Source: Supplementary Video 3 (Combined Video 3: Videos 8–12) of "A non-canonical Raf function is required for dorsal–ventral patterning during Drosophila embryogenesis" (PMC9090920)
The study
The authors study Raf926, a Raf allele with a 17-nucleotide deletion that causes a frameshift and early stop codon. They use live imaging, transcriptomics and optogenetics to test what Raf does in patterning the early embryo. Mutant embryos come from mothers with Raf926 mutant germlines.

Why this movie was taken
To follow Dorsal, the fly NFκB protein controlled by the Toll pathway, in living embryos. Dorsal-GFP (green), supplied maternally and zygotically, shows where Dorsal protein is. Confocal imaging of early embryos; the mutant in Video 10 is filmed from cellularization. Top row: wild type, whole embryo with the ventral side in view (Video 8) and close-up (Video 9). Bottom row: Raf926, whole embryo (Video 10), close-up (Video 11), and brightfield of the Video 10 embryo to check its development (Video 12). Scale bars 50 µm for whole embryos, 10 µm in Video 11. Each panel has its own clock in minutes; at the end they read 97.5 (Video 8), 81 (Video 10), 73.5 (Video 11) and 75 (Video 12).

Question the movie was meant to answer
Where is Dorsal-GFP within cells and across the embryo over time, and does this differ between wild-type and Raf926 embryos?

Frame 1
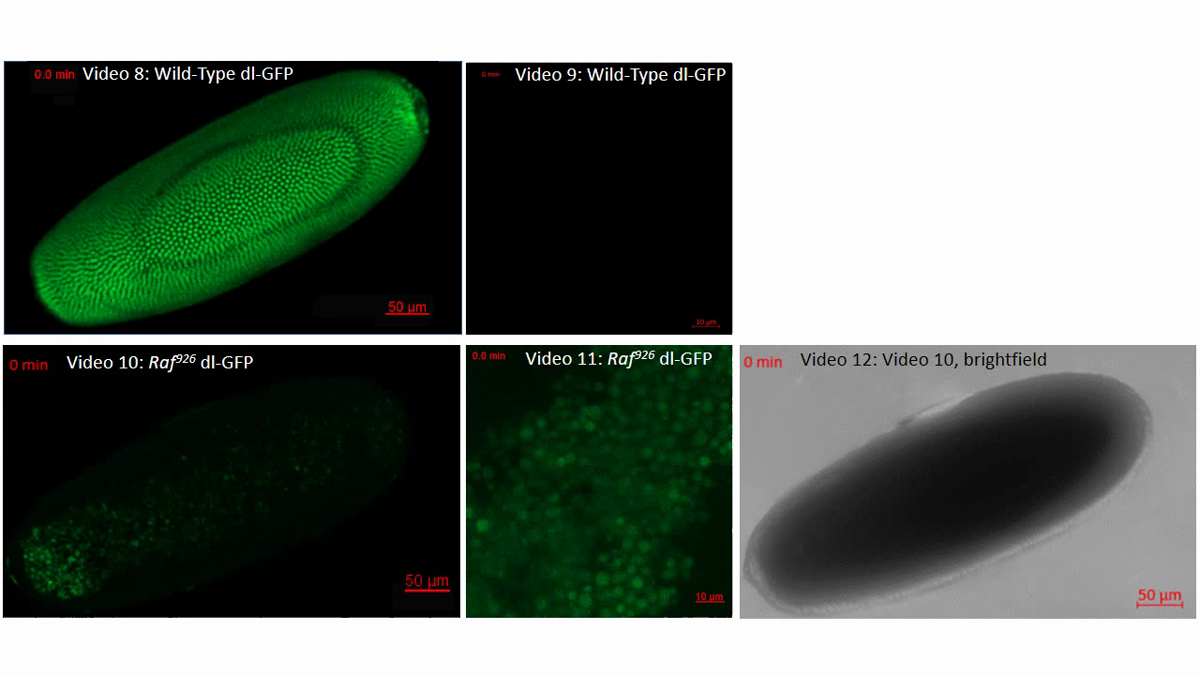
Dorsal is the NFκB-family factor that patterns the fly's back-to-belly axis. From other work, Cactus holds maternal Dorsal in the cytoplasm until ventrally activated Toll triggers Cactus destruction; Dorsal then enters ventral nuclei, switching on mesoderm genes such as *twist* and *snail* and repressing dorsal ones. Raf is best known for relaying Torso signals at the embryo's poles, so the experiment asks whether losing maternal Raf also disturbs Dorsal's level or location.

The wild-type embryo is a blastoderm, probably in nuclear cycle 14, with closely packed, regularly spaced nuclei beneath its surface; small round pole cells outside one end mark the posterior. Dorsal-GFP already fills the ventral nuclei, which stand out from their surroundings, so Toll signalling has evidently released it. The darker ring around the ventral field is probably a focal-plane or flattening effect rather than an expression boundary. The wild-type close-up is still blank and says nothing about Dorsal.

The Raf926 embryo, filmed from cellularization, shows no array of Dorsal-filled nuclei. Its cortex, where the nuclei should lie, gives only a faint, featureless signal. The brighter signal comes from scattered round bodies concentrated toward one pole and, in the trunk, lying some 35–40 µm inside the embryo's outline. Close up, these bodies are unequal in size and irregularly spaced. Their depth and form suit autofluorescent yolk granules better than nuclei, though no nuclear or yolk marker is present. Brightfield shows an intact embryo with a clear cortical layer around dark yolk, arguing against gross collapse. Different viewing angle or imaging settings could contribute to the dimness.

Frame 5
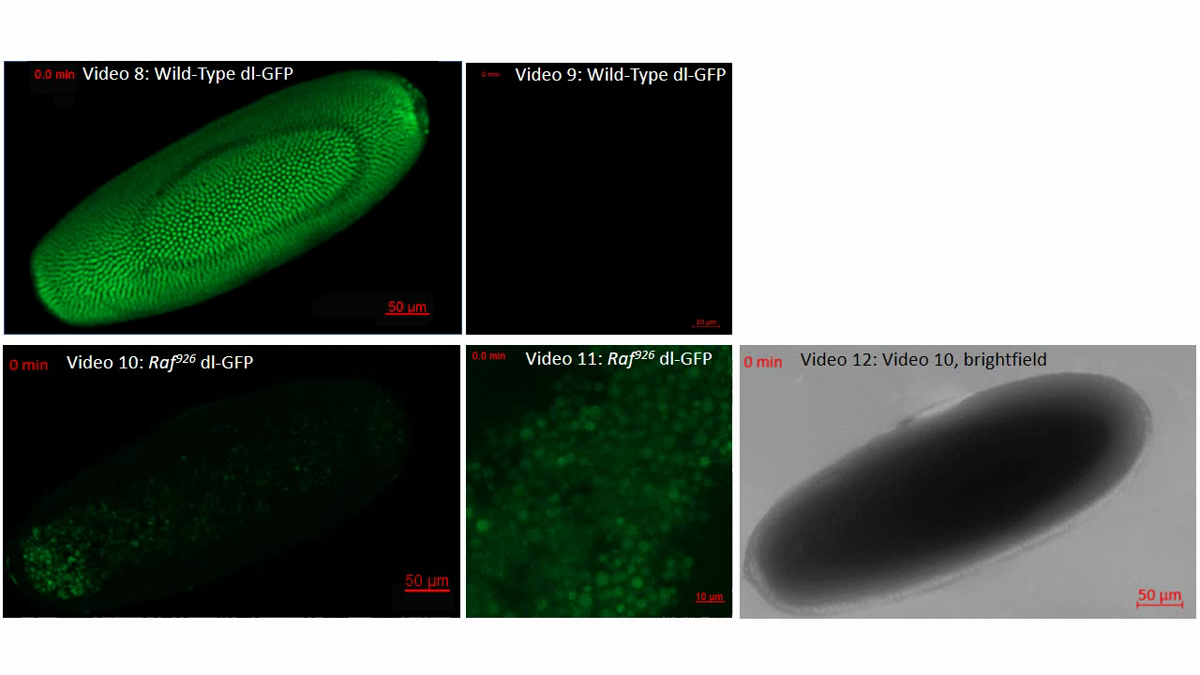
Neither embryo has visibly changed: every panel still reads zero minutes, so no developmental time has passed and this frame repeats the starting state. The wild-type embryo keeps Dorsal-GFP in its ordered ventral nuclei, while the Raf926 embryo keeps its faint, unpatterned cortex and its brighter round bodies, concentrated toward one pole.

The stillness therefore says nothing about how stably Dorsal is held in nuclei, or whether the mutant will still build a ventral pattern. The wild-type close-up remains blank, so the two genotypes cannot yet be compared at the scale of single nuclei.

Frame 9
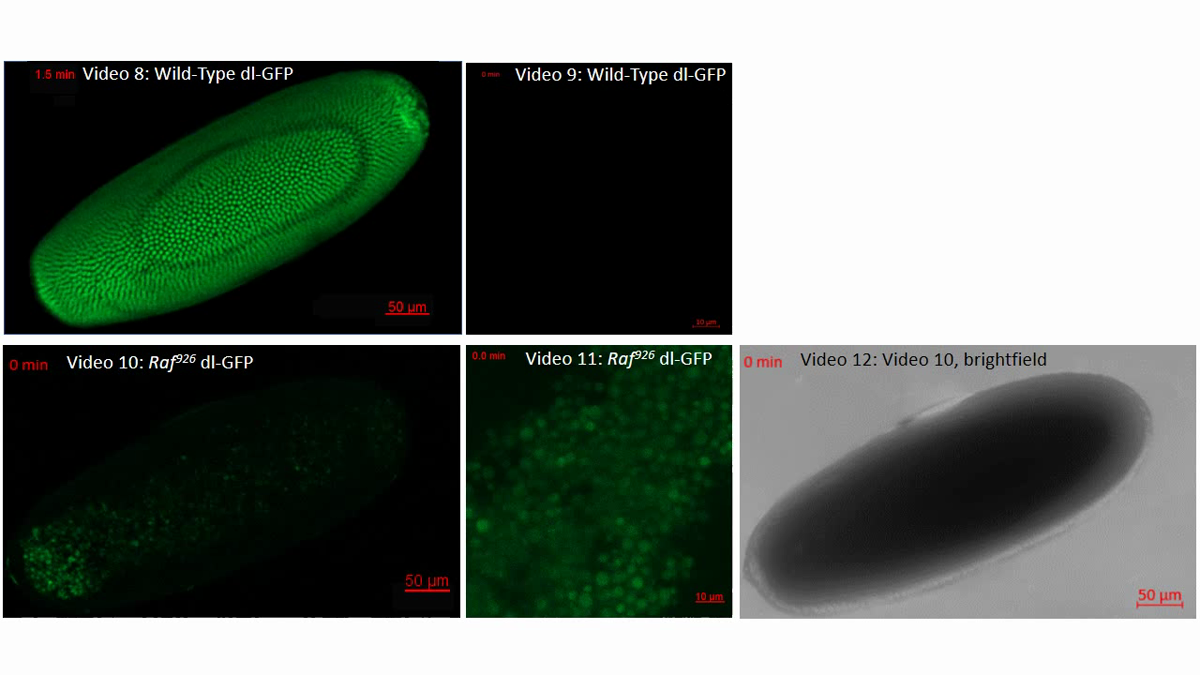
The wild-type embryo shows Dorsal in its ventral nuclei at 1.5 minutes, in an array as regular and as contrasted against the cytoplasm as before. From other work, Dorsal keeps shuttling across the nuclear envelope, so a steady level probably reflects import balanced by export, with Toll signalling still freeing Dorsal from Cactus, rather than a fixed pool. None of the ventral nuclei visibly lose Dorsal-GFP to the cytoplasm, as they would at the envelope breakdown of a syncytial division. That fits the long interphase of cycle 14.

The nuclei do not line up one-to-one with those of the opening picture, and the step between the two is abrupt, so that picture may belong to another moment. Persistence of single nuclei over these 1.5 minutes is therefore not shown. The pole cells and the bright tissue beside them differ between the two pictures for the same reason.

The Raf926 clocks have not advanced, so its unchanged appearance does not show that the mutant distribution is stable.

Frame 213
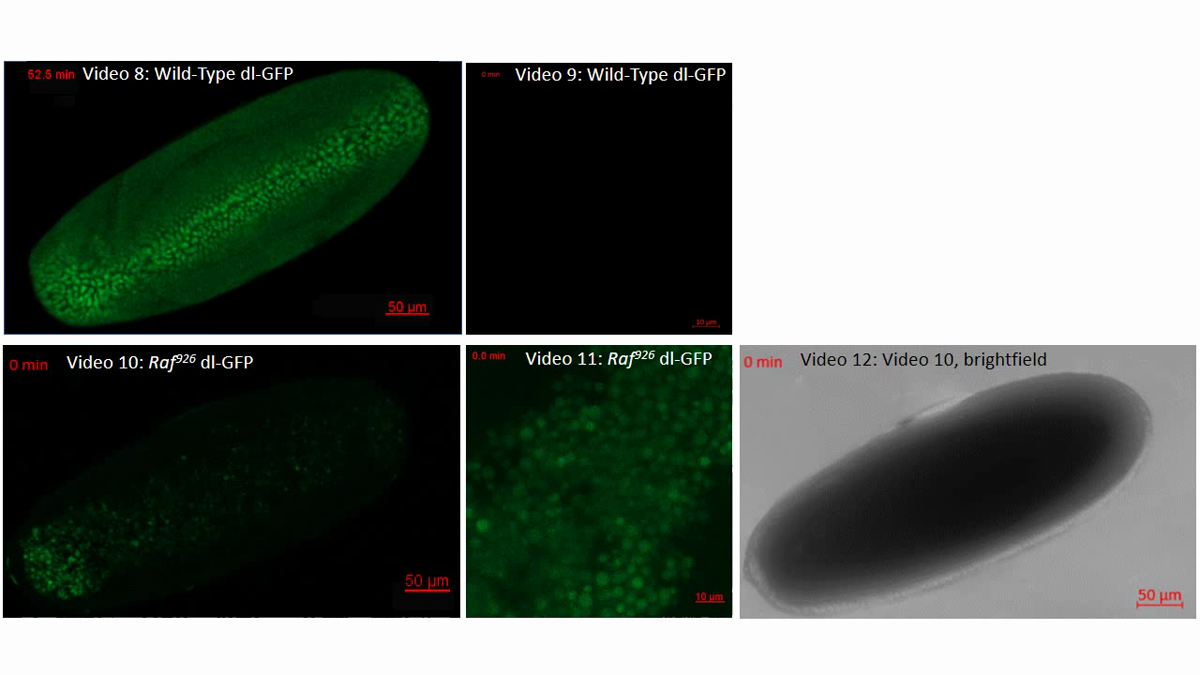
The wild-type embryo has gastrulated, turning Dorsal's ventral information into tissue shape. Its nuclear Dorsal array stayed orderly and equally contrasted to about 28 minutes without a division, supporting cycle 14; around 10.5–12 minutes it matches the opening picture nucleus for nucleus, so that picture was taken then. By 33–34.5 minutes the array breaks up first near the posterior end, by 39 two crowded rows of nuclei flank the midline, and by 43.5 a furrow lies open between them, lined by cells rich in Dorsal-GFP. By 52.5 minutes it has closed, probably with the presumptive mesoderm internalised. From other work, Dorsal activates *twist* and *snail*, whose targets drive actomyosin to constrict ventral cell apices and fold the sheet inward.

Dorsal-GFP-filled nuclei now form a midline band, its intensity profile narrowed from about 100 to 60 µm and broader at both ends, while the flanks are dim and diffuse. The band is probably mesectoderm and neighbouring ectoderm drawn to the midline. Flank signal falls by about two-fifths over the same 25 minutes, most steeply as the furrow forms, so the ventral cells that carried it were probably pulled to the midline and replaced by more lateral, Dorsal-poor cells; export from nuclei, focus or bleaching could contribute.

The Raf926 clocks remain at zero, so whether the mutant can gastrulate is untested here.

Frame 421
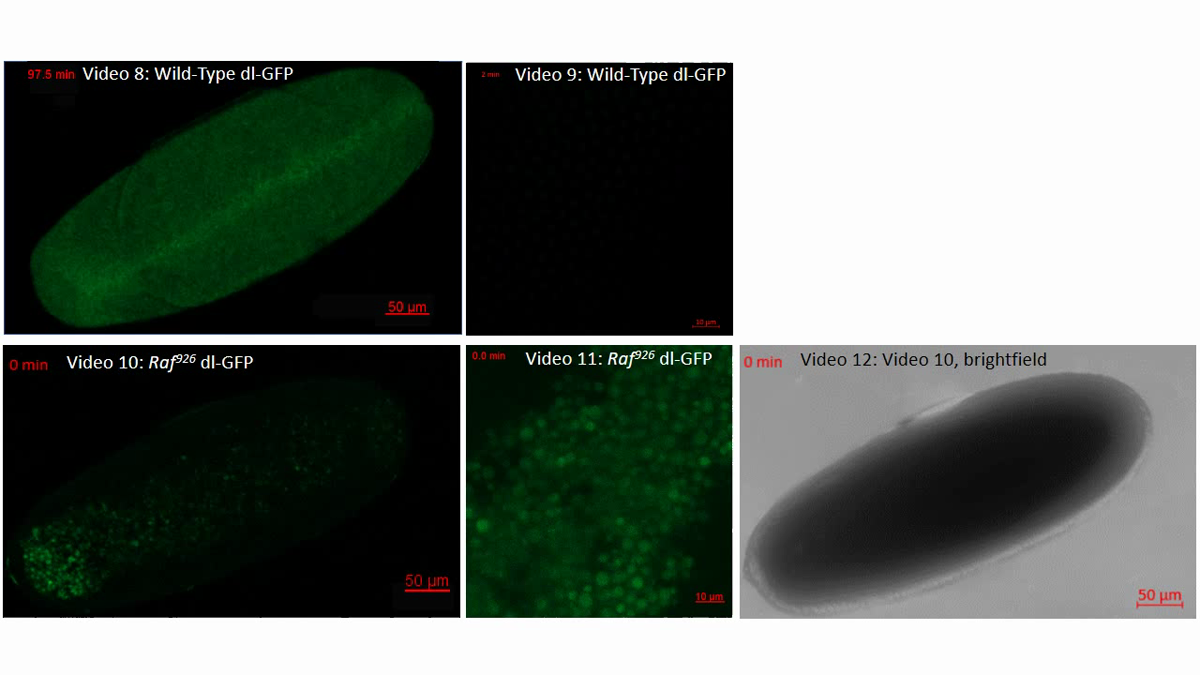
The wild-type embryo is clearing Dorsal from the nuclei beside its closed midline, ending the ventral nuclear pattern after gastrulation. Dorsal-GFP still fills these nuclei at about 58 minutes, but their contrast above the flank level drops by roughly two-thirds by 67.5 and is gone by about 88, leaving a thin midline stripe without distinct nuclei. Between about 63 and 68 minutes the spots also become smaller and less regular, so postblastoderm divisions, which would release nuclear Dorsal, may start the fall. The broader ventral patch at the head end fades in step, behind which curved folds, probably the cephalic furrow, show that the embryo is still developing.

The flanks keep, and slightly gain, diffuse Dorsal-GFP, so bleaching alone is a poor explanation; net export or degradation of nuclear Dorsal is more likely. Toll signalling has probably fallen, letting Cactus re-accumulate, though neither is reported here. Nuclei moving out of focus could contribute. The remaining stripe may be cytoplasmic Dorsal in crowded midline cells.

The wild-type close-up now begins to show very faint, regularly spaced, nucleus-sized spots at 2 minutes. The Raf926 clocks still read zero, so whether the mutant clears Dorsal similarly is unknown.

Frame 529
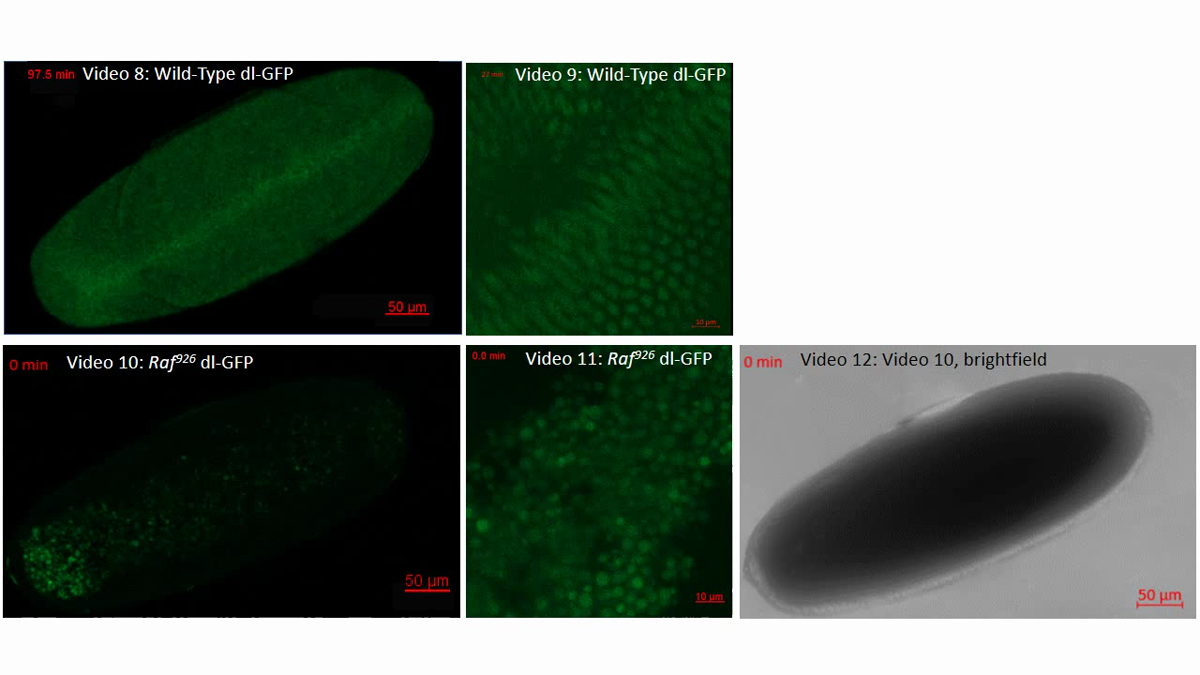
The wild-type ventral epithelium goes from a still array of Dorsal-filled nuclei to a folding sheet, now visible cell by cell. From about 11 to 20 minutes on the close-up's clock, Dorsal-GFP sits in nuclei about 5.6 µm apart, almost perfectly evenly spaced, with darker cytoplasm between them, and none divide, as expected of cycle 14. The nuclei gain contrast until about 21 minutes and then hold it, while nuclei, cytoplasm and later the furrow all brighten together. That field-wide rise is probably optical, since the whole wild-type embryo, which furrowed from about 39 minutes on its own clock, already held bright and steady nuclear Dorsal well before. Rising Dorsal import is therefore not established.

Soon after 20 minutes, cells on one side become elongated and aligned. By about 26–27 minutes a dark hollow almost free of nuclei opens there, bordered by stretched cells, while nuclei farther away stay rounder. This is probably the ventral furrow: constricting apices drive nuclei basally, and the invaginating sheet pulls on its neighbours. The hollow therefore probably marks cells leaving the focal plane rather than losing Dorsal.

The Raf926 clocks remain at zero.

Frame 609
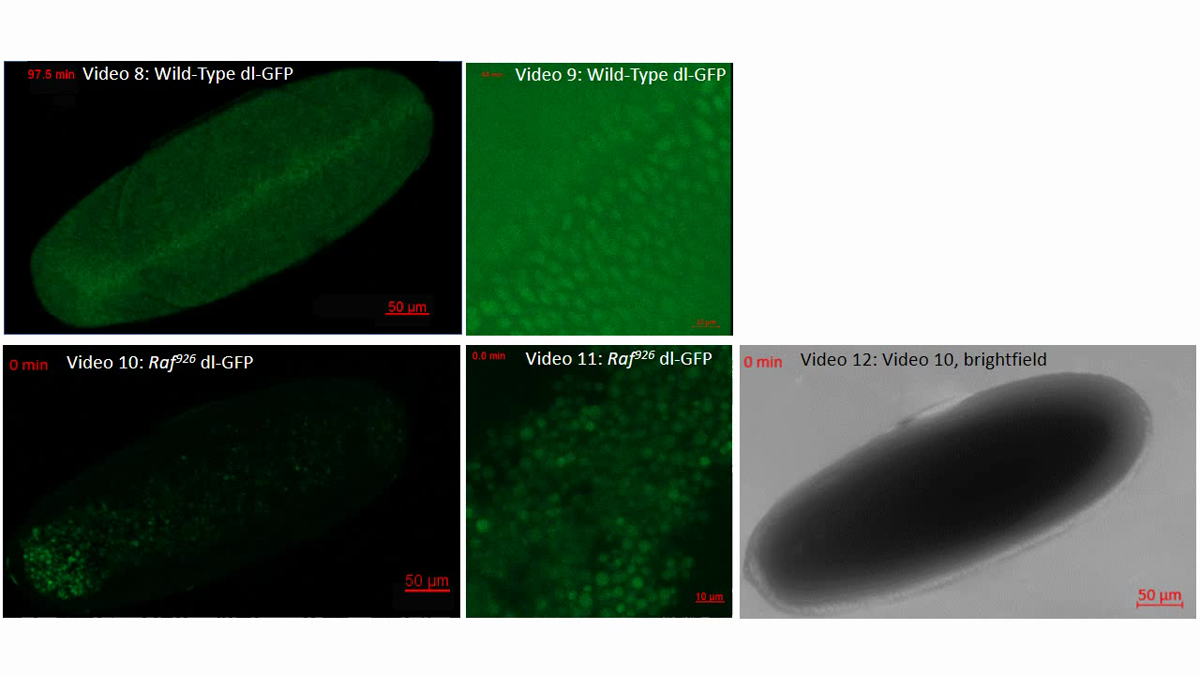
The wild-type embryo seals its ventral furrow, confirming that the dark hollow was invaginating tissue. The hollow lengthens into a straight midline groove by about 35 minutes on the close-up's clock, narrows to a slit within a few minutes and is only a thin dark line by 41–43. The flanking cells stretch toward the groove, then their nuclei become shorter and more regular as it closes, probably because the inward pull relaxes once the presumptive mesoderm is inside.

Dorsal stays nuclear in the cells drawn to the midline, so gastrulation itself does not strip it out: the nuclei stand as far above their surroundings at 43 minutes as they did before the furrow opened. By the last frame, at about 48 minutes, Dorsal-GFP-filled nuclei form a band beside the midline while tissue on either side looks nearly uniform, matching the narrow band in the whole embryo. Their contrast has then dropped by about a quarter, which may be the first Dorsal leaving nuclei. Most of the apparent fading, however, comes from a haze that brightens nuclei, cytoplasm and groove alike and is probably optical.

The Raf926 clocks still read zero.

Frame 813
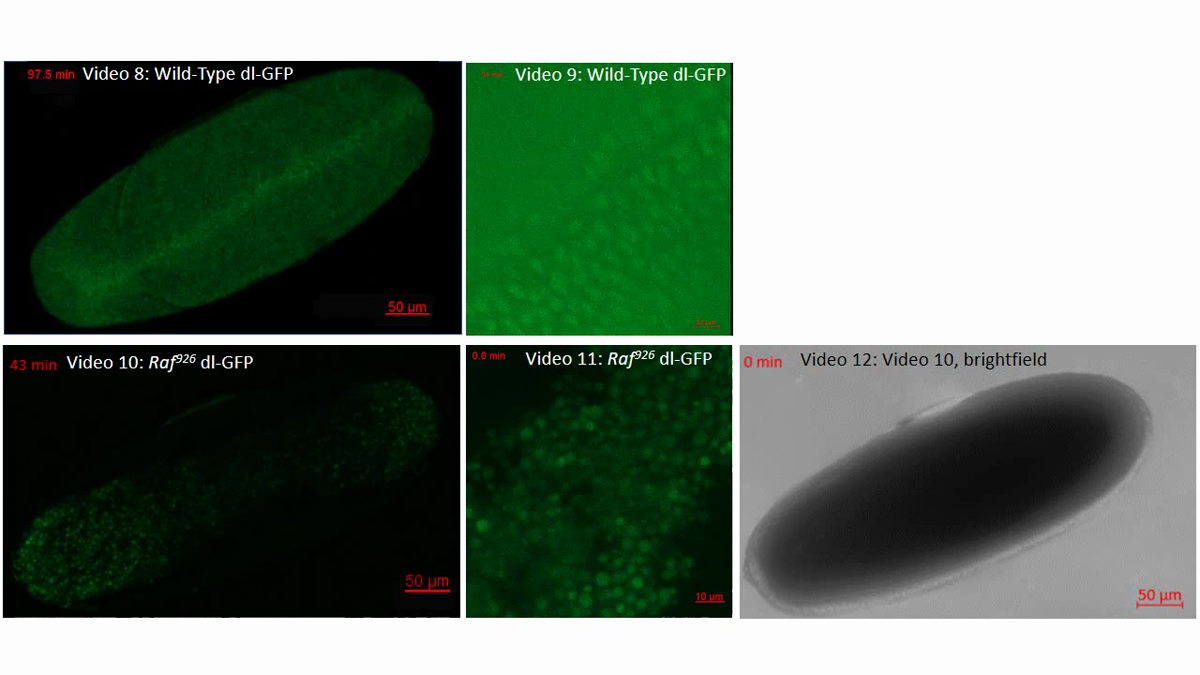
The Raf926 embryo builds no ventral Dorsal domain. Over 43 minutes from cellularization its cortex, where wild-type nuclei carry Dorsal, keeps only a faint, smooth signal with no nuclear array, no midline band and no furrow. That is what Dorsal left in the cytoplasm would give, probably because Toll signalling does not release it, although the viewing angle could hide a ventral domain.

The bright bodies do move. They go from coarse spots clustered at one pole to finer, denser spots at both, with the trunk dimmer between them. The change is not steady: they spread along the trunk by 13 minutes, draw back at 18, fill both ends by 24 and link them again by 33. Along the trunk they stay roughly 40 µm inside the outline, in a column that narrows and widens. Yolk granules carried by flow in the yolk sac, passing in and out of focus, explain this better than Dorsal moving between nuclei.

In wild type, midline nuclei lose more contrast by 56 minutes on the close-up's clock, to about 60% of the 43-minute level, supporting some loss of Dorsal from nuclei as well as haze. The mutant close-up and brightfield have not started.

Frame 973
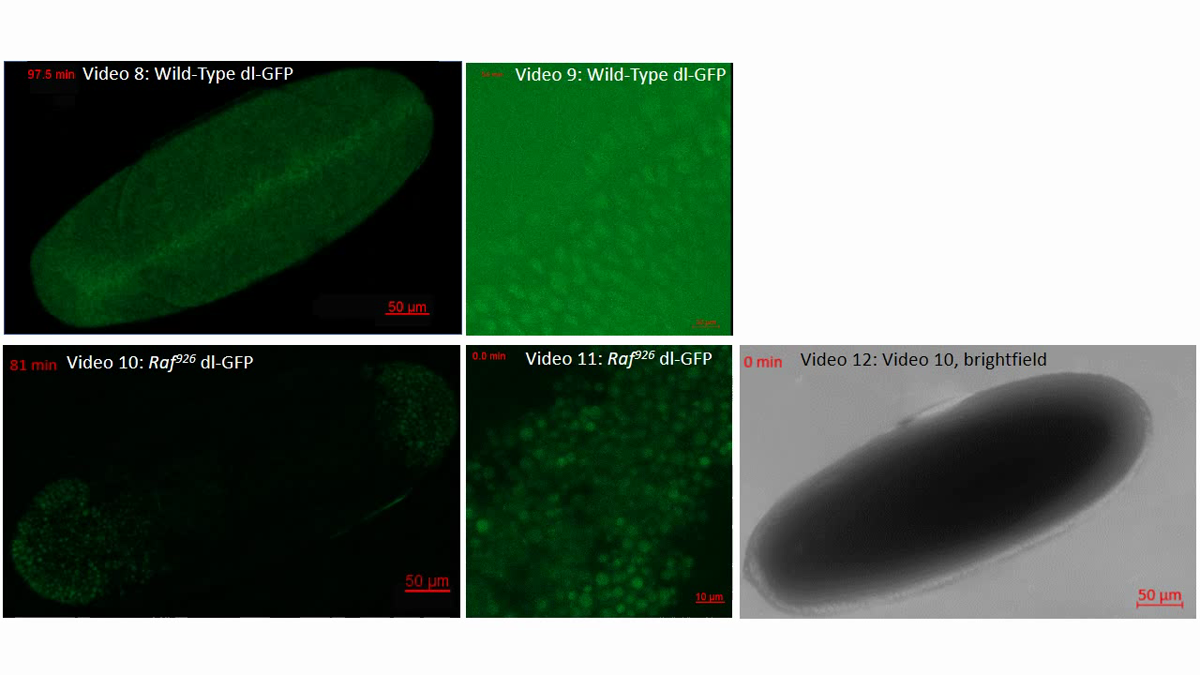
The Raf926 embryo ends with its bright bodies in two polar caps and still no Dorsal-filled nuclei in its faint cortex. The bodies link the poles through the trunk at about 49–61 minutes, thin out there by 70 and are nearly gone by 76. By 81 minutes they fill two rounded caps, one with a curled rim like a fold. Bleaching alone would not spare the caps, so the contents have probably been displaced toward the poles or have left the focal plane in the trunk. In the same study, a Raf926 embryo carrying free GFP rather than Dorsal-GFP also comes to hold its bright bodies mainly at the two ends with a dark middle, which argues that the caps reflect moving contents rather than a Dorsal pattern.

No midline furrow or band forms before the trunk darkens, strengthening the case that ventral patterning fails, though viewing angle remains a caveat. Polar enrichment should not be read as polar Dorsal signalling, because the caps consist of the same uneven bodies as before. The mutant close-up and brightfield remain at zero, so whether this embryo's tissue is still healthy is unknown.

